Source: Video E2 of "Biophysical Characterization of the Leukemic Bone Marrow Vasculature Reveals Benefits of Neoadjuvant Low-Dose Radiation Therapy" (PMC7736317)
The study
The authors use time-lapse multiphoton microscopy through the skull (calvarium) of live, isoflurane-anaesthetised mice to study bone marrow blood vessels. They follow a fluorescent tracer in blood and tissue, fit it to a two-compartment model, and compare healthy mice, mice with B-cell acute lymphoblastic leukemia and mice given low-dose radiation.

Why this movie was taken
It is the healthy reference, labelled "Control" and "150kDa Dextran": a C57BL/6J mouse without leukemia. TRITC-dextran (150 kDa) is injected through an intravenous catheter during acquisition. Blue is the second harmonic signal of bone collagen; the white/gray channel is presumably the dextran (the colour key is not given), and what gives the gray signal before injection is not stated. Single panel. The printed clock, read as h:min:s, runs from -00:00:17 to 00:52:57; time zero is presumably the injection or dextran arrival. Scale bar 100 µm. Images may drift slightly.

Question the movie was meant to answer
Where does the dextran signal appear in healthy marrow, and how do its distribution and brightness, and the vessels it outlines, behave over time?

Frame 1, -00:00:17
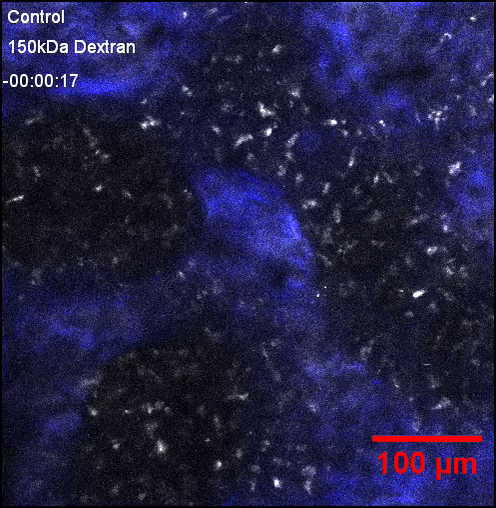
The skull's marrow fills cavities in the bone, and here collagen, seen by its second harmonic signal, forms the walls and ridges around several dark marrow spaces roughly 100-200 µm across. In other work on mouse calvarium, these spaces hold densely packed blood-forming cells threaded by arterioles and a network of wide, thin-walled sinusoids. Sinusoidal endothelium has little basement membrane, which lets mature blood cells and some plasma macromolecules cross, so marrow vessels leak more than those of most tissues. The 150 kDa dextran is about as heavy as an antibody, so it should first mark flowing plasma; how fast it then appears between the cells reports wall permeability, while its loss from blood reflects both leakage and clearance.

Seventeen seconds before time zero, the marrow is at baseline: no continuous vessel is outlined, so the sinusoids are present but invisible without tracer in their plasma. What does show are scattered, separate specks, many about the size of a cell and some elongated, lying within the cavities and along the bone. They are probably autofluorescent marrow cells, perhaps macrophages or granulocytes, though residual label cannot be excluded. Their signal is the background against which dextran arrival must be judged.

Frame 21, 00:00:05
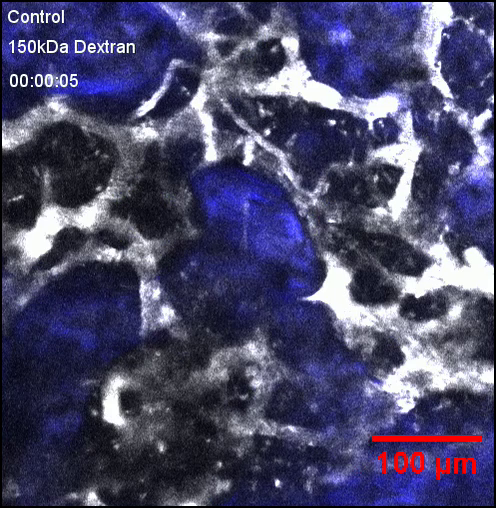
The circulation has delivered dextran to the marrow, and labelled plasma now fills a connected network of vessels that was invisible in the picture shown up to time zero. That one pre-injection picture is held under all the earlier clock readings, so the exact filling time cannot be read, but it was at most about 20 seconds. Arrival over most of the field in that time fits delivery by flowing blood, since a 150 kDa molecule would diffuse only tens of micrometres. Broad, irregular channels, some 30-40 µm wide, branch and rejoin through the cavities and along the bone, as expected of sinusoids. A few thinner, straighter vessels, roughly 10 µm across, are probably arterioles or capillaries, but the order of filling that would identify them was not captured. A thin streak, also new, crosses the central bone prominence and may be a small vessel or fluid-filled canal in the bone.

Delivery is not complete: the tissue just beneath that prominence and the lower left corner show little label. Between the vessels, islands of blood-forming tissue remain dark, so most tracer is still intravascular. Gray haze beside some channels could be early leakage, but out-of-focus sinusoids are at least as likely. Most baseline specks in these islands persist in place, supporting stationary, extravascular cells. The widest vessels look saturated, which hides their true plasma concentration.

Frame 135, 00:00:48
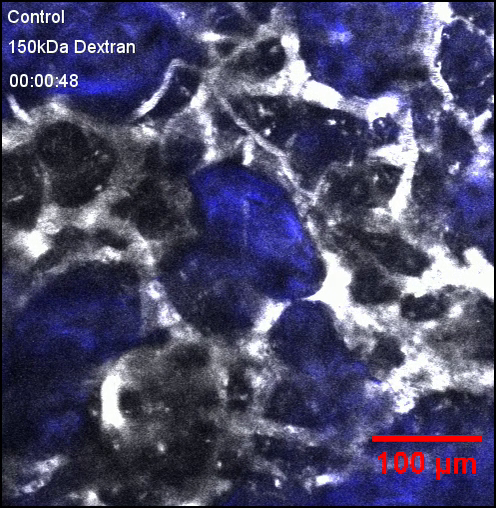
The marrow circulation is still distributing the bolus, and some vessels receive it later than others. A channel curving beneath the central bone prominence fills mostly between 5 and 20 seconds, joining sinusoids on either side, and a short segment at the upper left fills between 5 and 10 seconds. Another at lower left brightens more slowly and is still gaining at 48 seconds. The bone's collagen pattern barely changes, so a focus shift is unlikely to explain all of these. The late segments probably lie on longer or slower flow paths.

The late channel does not rise and fall as one. Its right end reaches near saturation by about 30 seconds and stays bright, whereas the middle loses about half its signal in a single step between 21 and 26 seconds and recovers only partly. Some sinusoids on the left lose roughly a tenth to a fifth of their signal between 5 and 10 seconds, then hold nearly steady, while unsaturated vessels above and to the right of the prominence do not drop. A concentrated first pass followed by mixing into the whole blood volume could contribute, but such local, abrupt changes fit shifts in local flow, cell content or small tissue movements as well. The islands of blood-forming tissue stay largely dark, so leakage is not yet clearly visible.

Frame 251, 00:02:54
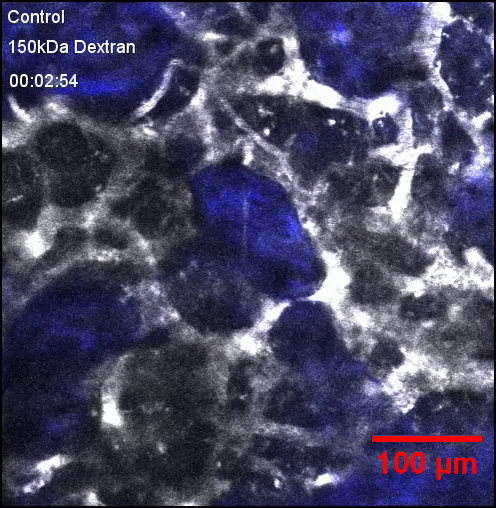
Dextran is probably beginning to cross the sinusoid walls into the blood-forming tissue. Beside the central bone prominence, the islands on its right, sharply dark at 48 seconds, gradually turn gray over the next two minutes, and their borders with the neighbouring sinusoids soften. Mixing of the bolus in blood would not produce this, because many plasma-filled channels hold steady or dim slightly while the tissue beside them brightens. Once outside, a molecule this size could diffuse a few tens of micrometres through tissue in two minutes, enough to enter these islands, so slow filling suggests that the wall or tightly packed cells limit entry.

Leakage looks uneven: islands on the left stay mostly dark, perhaps because their vessels are less permeable or carry less tracer. A slight focus change could contribute, since one bright vessel segment at lower left narrows and dims near the end, but the gradual rise began earlier. The vessel network itself keeps its layout.

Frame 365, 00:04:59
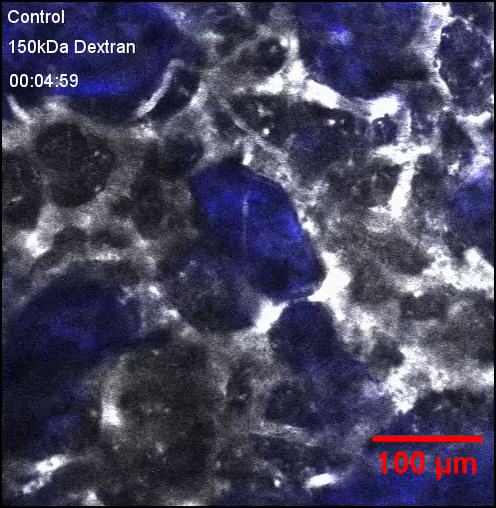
Dextran probably continues to enter the blood-forming tissue, but more slowly. To the right of the central bone prominence, the islands keep turning grayer and less distinct from the sinusoids around them, gaining roughly half as much as in the previous two minutes. Over the same time the bone's collagen signal, which does not depend on tracer, falls by about an eighth and fairly evenly, so this rise occurs against weakening light and brightness alone gives no true entry rate. Slowing could mean that the spaces open to so large a molecule are filling, or that return to blood is starting to balance entry.

Left of the prominence, several rounded islands remain clearly dark beside labelled sinusoids, so five minutes of exposure has not evened out tracer between blood and tissue. The sinusoid walls, or the little fluid space between packed cells, probably restrict a molecule this large.

The vessels keep their layout and most of their brightness, fitting slow clearance of 150 kDa dextran from plasma, although saturation could hide a modest fall in the brightest channels. Just below the prominence, one channel segment widens while the neighbouring patch dims; a slight focus shift explains this more simply than dilation or rerouted flow.

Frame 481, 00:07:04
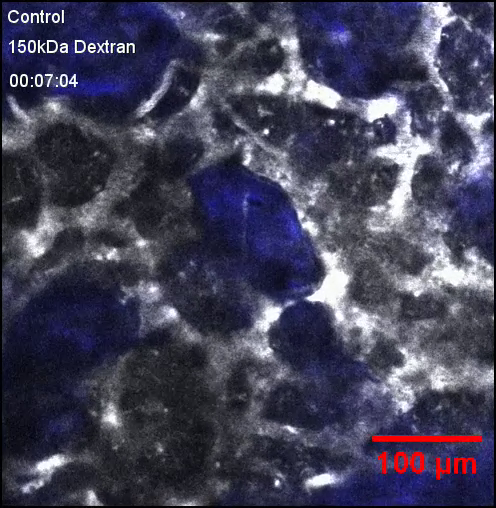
The marrow seems to be in a slow phase, with dextran still concentrated in the sinusoids and little further net entry into the blood-forming tissue that can be resolved. Over these two minutes, the islands to the right of the central bone prominence nearly stop brightening, while the rounded islands on the left remain dark against the vessels around them. Leakage may be continuing slowly, or return to blood may be partly balancing it; brightness alone cannot separate these, because tracer can move in both directions. Collagen keeps dimming, by about a tenth, so a small continued gain in the tissue could also be masked by weakening light.

Most sinusoids keep their course and signal, so plasma still carries plenty of tracer. The channel just below the prominence loses some of its brightest area, and the sinusoid at lower right narrows as the area beside it turns hazier. The collagen pattern holds its overall shape, so any depth change is small, but one is still likelier than constriction or a local leak. That channel's partial reversal also strengthens the earlier reading that its widening was not true dilation.

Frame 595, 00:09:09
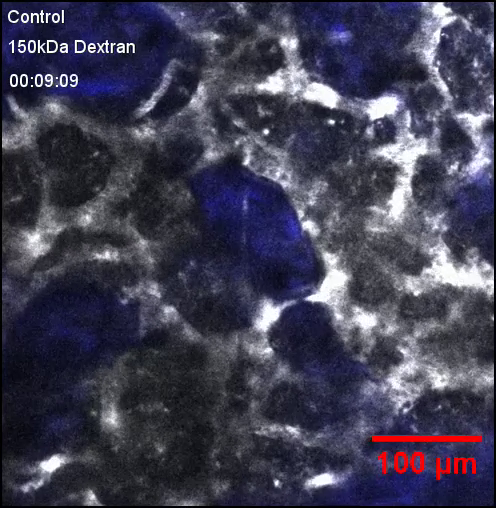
The marrow holds a near-plateau: the sinusoids still carry abundant dextran, and the blood-forming tissue has stopped gaining signal. To the right of the central bone prominence, two of the gray islands dim by up to a tenth and another holds steady, while the rounded islands on the left stay dark nine minutes after arrival. Collagen dims by a similar tenth, so the slight fall need not mean that dextran is leaving the tissue. The persisting contrast fits restricted entry and slow plasma clearance, though exchange in both directions could continue without changing brightness.

The sinusoid at lower right becomes dimmer and more mottled, with small, roughly cell-sized dark gaps. Dextran normally stays outside living cells, so these gaps are probably blood cells displacing plasma, or marrow cells along a wall cut at a grazing angle. Because the patches shift gradually and nearby tissue shows no matching, lasting rise, a small depth change is likelier than lost flow or a local leak. Discrete bright specks do not clearly multiply, so uptake of tracer by phagocytes is not evident yet.

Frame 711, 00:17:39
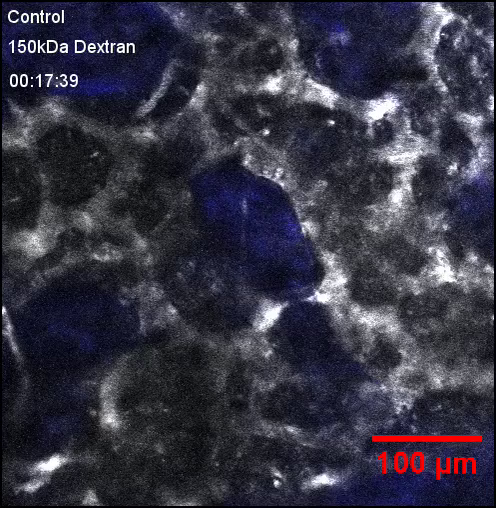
The sinusoids still carry abundant dextran nearly 18 minutes after arrival, but their signal is now falling. The fall is modest until about 13:37 and steeper afterwards, when the brightest channels beside the central bone prominence shrink to smaller bright patches. By 17:39 most measured vessels have lost about a sixth to a quarter of their signal since 9:09. Bone collagen, whose second harmonic signal does not depend on tracer, loses about a quarter over the same time, evenly across the bone and with its pattern kept. Weaker excitation or light collection could therefore explain most of the vessel fading, and plasma clearance or leakage need not be large.

The islands of blood-forming tissue do not gain signal as the vessels fade: those to the right of the prominence dim by a similar fraction, and the rounded islands on the left stay dark. Continued exchange is possible, but this gives no evidence of further net accumulation.

At the left edge, a thin, curved vessel appears along the bone only at 17:39, within one minute. A crescent-shaped vessel nearby lengthens at the same moment, and the left half of the marrow changes more than the right. A small local focus shift fits this better than new growth, though reopened flow cannot be excluded.

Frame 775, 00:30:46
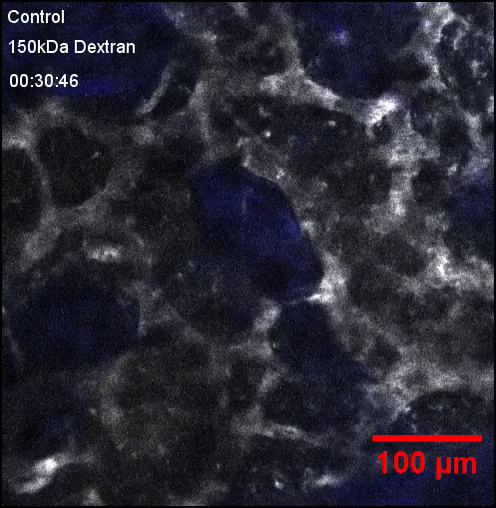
The sinusoids keep losing dextran signal, gradually over these 13 minutes, yet remain the brightest compartment half an hour after arrival. Most vessels lose about a fifth to two fifths of their signal, and collagen loses a little over a quarter across the bone. The two overlap, so slow plasma clearance is plausible but is not separated here from weakening light.

The blood-forming tissue right of the central prominence darkens along with its vessels, by up to about a third, and its islands stay distinct. Leaked dextran is therefore not visibly building up there. Some may be returning to blood or draining as plasma levels fall, but less out-of-focus vessel light and the general dimming would look similar.

The thin vessel at the left edge fades unevenly: it dims by about 21:41, partly brightens again near 24:43 and is nearly lost by 27:44. At 30:46 the nearby crescent-shaped vessel also fades within a minute, as much of the left side changes. Such flicker argues against vessel growth; small movements of the focal plane are the simplest cause, though intermittent flow in a small vessel remains possible. Bright specks do not clearly multiply, so phagocyte uptake remains unproven.

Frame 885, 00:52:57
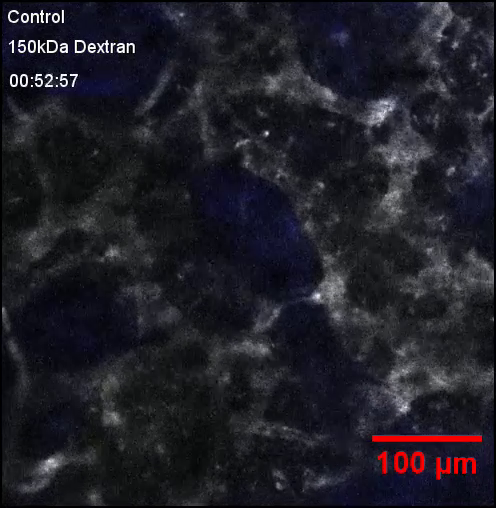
The sinusoids lose a little more dextran signal but still outline the marrow network nearly 53 minutes after arrival, so a healthy circulation appears to retain some of this large tracer. Most vessels lose about a fifth to a third of their remaining signal, gradually and unevenly: broad channels to the right of the central prominence keep their course, while those around the rounded left-hand islands become faint. Collagen loses about a quarter over the same period. Because vessels and bone fade by similar fractions, true loss of tracer from plasma may be small; slow clearance and leakage cannot be measured from this fall.

The blood-forming tissue darkens alongside the vessels, with no visible late build-up. Dextran that entered early may be returning to blood or draining, although loss of overall signal could hide some that remains.

The thin left-edge vessel is visible again from about 37 minutes, fades, and brightens once more near 48 minutes. Its repeated coming and going fits focus movement or intermittent flow, not growth. Persistent cell-sized specks stand out more as their surroundings fade, without exceeding their number before injection, so phagocyte uptake remains unproven.

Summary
Healthy calvarial marrow receives plasma through a branching vessel network, and its broad channels are probably sinusoids. Before injection (-00:00:17) no vessel network was outlined; only scattered, probably autofluorescent cells showed. By 00:00:05 blood flow had carried dextran through much of the network. Some paths filled seconds later, and one lower-left segment was still brightening at 00:00:48. From then to about 00:02:54, islands of blood-forming tissue right of the central bone prominence turned gray beside steady or slightly dimming vessels, which suggests dextran was crossing sinusoid walls, while left-hand islands stayed mostly dark. The rise continued at about half the pace to 00:04:59, then nearly stopped by 00:07:04. Afterwards vessels and tissue dimmed to 00:52:57, with the sinusoids still brightest. Collagen dimmed throughout, evenly and with its pattern kept, to about a quarter of its early signal. After about 00:10:30 it and the vessels fell by similar fractions, each losing roughly half or more, so most of the late fading may be loss of light. Slow plasma clearance, leakage and return of tracer may contribute. Small changes in vessel width and visibility are probably focus movements, though intermittent flow is possible; the overall layout persisted.

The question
The movie answers partly. Location is clear: dextran appears first in the vessels (00:00:05 and 00:00:48, against -00:00:17) and remains most concentrated there to 00:52:57. Tissue entry is probable, modest and uneven, supported by the rise right of the prominence between 00:00:48 and 00:04:59 while collagen was already dimming. In the companion movie labelled 4 Gy Control, tissue borders blur much more within two minutes, so wider spread would be visible if it occurred; that movie shows a different field. Brightness clearly falls from 00:17:39 to 00:52:57, without visible late tissue build-up, and vessel layout is stable. Permeability, clearance rate and true tracer loss cannot be read by eye, because early vessels saturate and light weakens. Collagen is not a simple correction: before about 00:10:30 it dimmed more than most vessels did. One healthy mouse also cannot show how leukemia or radiation changes these properties.

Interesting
1. Tissue right of the prominence grays more than the left-hand islands. Sinusoid permeability, cell packing or tracer supply may differ locally. Confidence is moderate for the difference, low for its cause. Motion-corrected image stacks with unsaturated plasma signal, endothelial labels and two dextran sizes would test this.

2. Neighbouring channels fill seconds apart, and one lower-left segment takes about two minutes. The marrow may contain fast and slow flow paths, which could affect local delivery of drugs or cells. Confidence is fairly high for the delay, low for its route. Faster imaging with an arterial marker and tracked red cells could map arrival and flow.

3. A thin streak, roughly 40 µm long, appears across the central bone prominence with the dextran at 00:00:05 and nearly fades by 00:52:57. It could be a small vessel or fluid-filled canal within bone. The collagen pattern around it barely changes as it appears, so a depth change is a less likely cause. Confidence is moderate that it contains tracer, low for its identity. Three-dimensional imaging before and after injection, with an endothelial label, would show what it is.

